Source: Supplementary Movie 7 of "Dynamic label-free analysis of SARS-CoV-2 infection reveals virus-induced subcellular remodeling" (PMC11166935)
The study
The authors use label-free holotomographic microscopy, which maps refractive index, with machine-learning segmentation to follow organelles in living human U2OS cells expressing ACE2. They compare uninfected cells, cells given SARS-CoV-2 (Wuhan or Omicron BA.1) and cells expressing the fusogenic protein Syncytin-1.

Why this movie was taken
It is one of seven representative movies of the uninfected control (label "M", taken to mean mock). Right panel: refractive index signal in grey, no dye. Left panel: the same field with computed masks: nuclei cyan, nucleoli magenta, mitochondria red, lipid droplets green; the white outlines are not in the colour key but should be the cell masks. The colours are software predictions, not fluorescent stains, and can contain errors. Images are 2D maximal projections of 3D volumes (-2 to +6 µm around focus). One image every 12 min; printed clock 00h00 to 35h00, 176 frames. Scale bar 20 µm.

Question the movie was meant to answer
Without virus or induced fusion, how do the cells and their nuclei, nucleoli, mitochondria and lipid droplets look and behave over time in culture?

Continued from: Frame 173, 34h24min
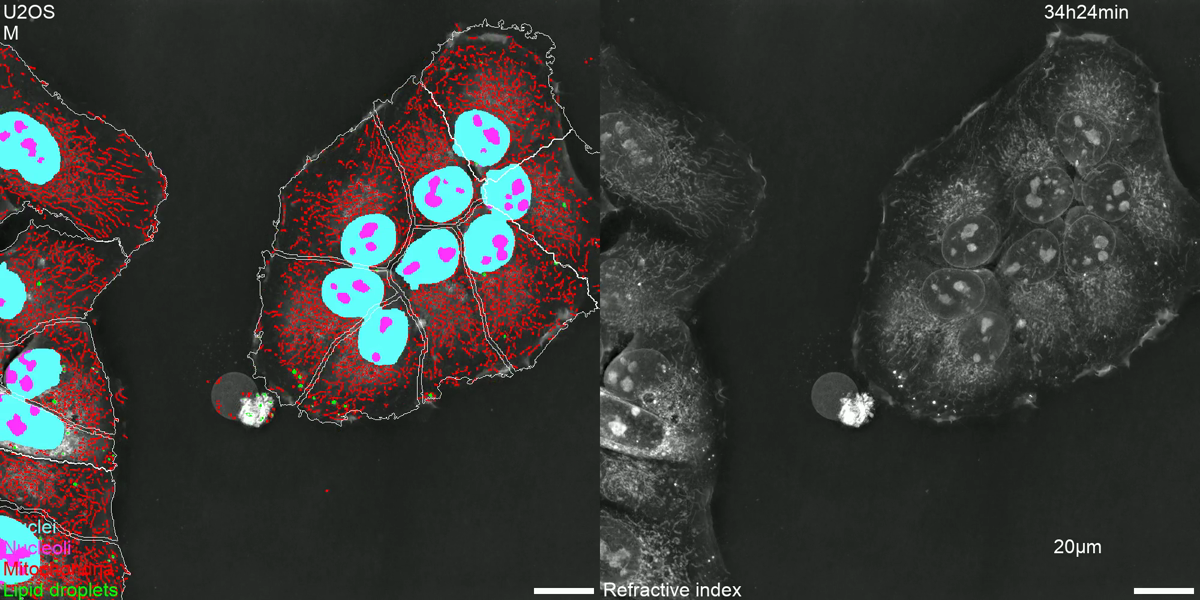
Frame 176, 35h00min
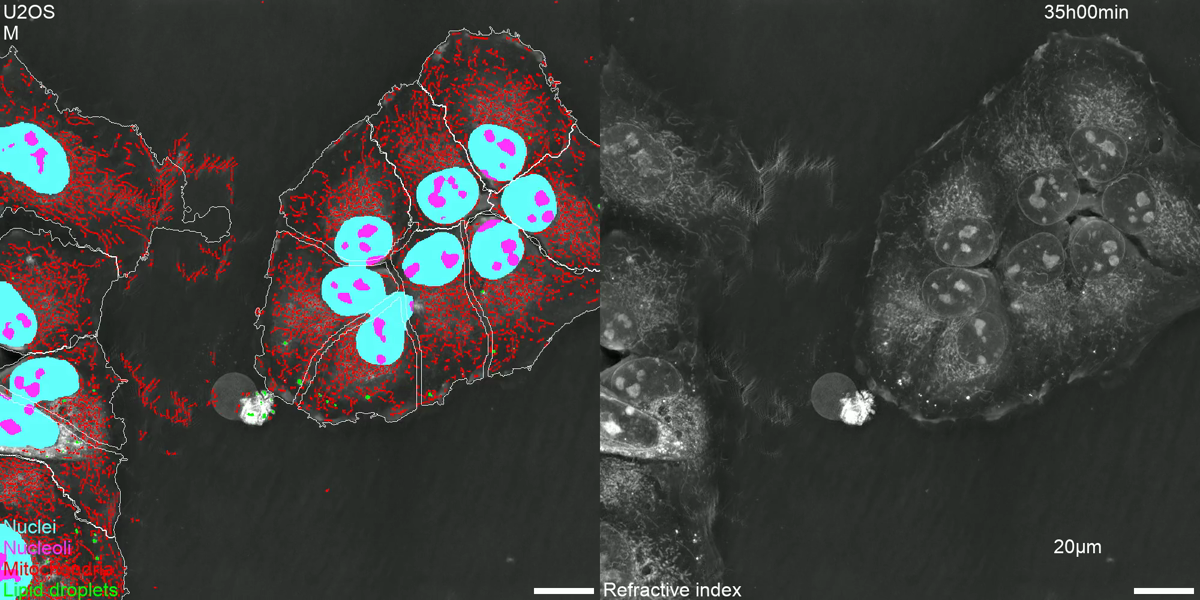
The central contacts of the eight-cell island loosen as the daughters rearrange. Small dark gaps widen between the upper and outer daughters, whose nuclei shift about 7 to 8 µm, mainly away from the neighbouring cells. Actomyosin tension pulling at cell corners would explain this, though thinning cytoplasm could also look like a gap. Eight nucleolated nuclei stay separate; the mask bridge between two of them and the "nucleoli" called at nuclear rims are segmentation errors.

The vacuole-bearing neighbour again shows dark round vacuoles beside its nucleus after hours without visible ones; they may have re-formed or come back into view. The streaks and "mitochondria" on bare substrate are probably acquisition artefacts, given their straight cut-offs and repetition, so I would not read them as upper-neighbour spreading.

The dead-cell remnant stays outside. Over 35 h by the clock this control therefore shows cells that crawl, divide and rebuild nuclei, nucleoli and mitochondrial networks, with few lipid droplets and no evident fusion.

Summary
These U2OS cells grow by spreading, rounding, dividing and respreading, and their organelles are rearranged at each step. At 00h00, two flat interphase cells carry nucleolated nuclei and mitochondrial threads. They pull in their edges and round, probably through actomyosin contraction and adhesion loss, and both have divided by 08h00. By 09h00 four daughters have nuclei and nucleoli again. Through G1 they form a cohesive island: ruffled lamellae advance first, probably by actin assembly, and mitochondria fill them later, probably along microtubules. The lower-right daughter shows a probable metaphase plate at 22h24 and divides from 22h36, the lower-left and uppermost follow by about 23h12, and the fourth rounds at 25h00; by 26h00 the island holds eight cells. These spread again until 35h00, their margin switching between inward-bowed and bulging as tension and protrusion compete. A neighbour also divides, between 17h00 and 18h00. A dense dead-cell remnant, probably stuck to neighbours' surfaces, drifts to the island's edge around 26h12 and stays outside it.

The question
The movie answers clearly for overall behaviour: without virus or fusogen, these cells stay separate, crawl and multiply. Clustered nuclei arise by division (07h36, 25h00), and eight outlined territories each hold one nucleus at 35h00. Nuclei stay smooth and nucleoli compact in interphase; nucleoli disappear from view at mitosis and return soon after. Mitochondria spread from the nuclear region to the margins (00h00, 18h48), and lipid droplets stay few and small. The answer is only partial for organelle amounts and shapes: this is one projected field, masks fail in rounded cells or merge crowded nuclei (25h00), and "mitochondria" on bare substrate at 35h00 are probably artefacts. Timing is also partial: this and two other control movies jump between 12h48 and 13h00, so recording probably paused there and intervals across it are minimum values. Comparison with infected cells needs the other movies.

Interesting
1. The four first-generation daughters re-enter mitosis at least 15 to 17 h after birth, three within about half an hour. Inherited cell-cycle timing could explain this, as cycle lengths correlate between sisters and cousins in neuroblastoma lineages (PMC7018508), or contact changes might influence rounding. The closeness in time is clear, the cause is not. FUCCI lineage tracking of touching and separated relatives would distinguish these.

2. In one newborn nucleus, two touching nucleoli become one large body about 2 h after division (between about 9h48 and 10h12), suggesting coalescence in G1. I am moderately confident for that nucleus, because the merger is seen step by step; in the second generation small nucleoli persist beside a two-lobed one (34h24), so it is not general. Tagged fibrillarin or nucleophosmin in fast 3D imaging would test this; EU labelling would show whether rRNA output changes.

3. The dead-cell remnant stays with neighbours for hours, apparently through a division, yet its round bleb keeps swinging about the core (to 3h24, 14h12 to 15h48, 21h12) and it probably drifts off at 26h12. This suggests surface tethering without completed engulfment. Confidence is moderate for tethering but low for its being one remnant throughout, since it leaves view more than once. A membrane label with a pH-sensitive dye on dead cells would show whether it was ever internalised and acidified.

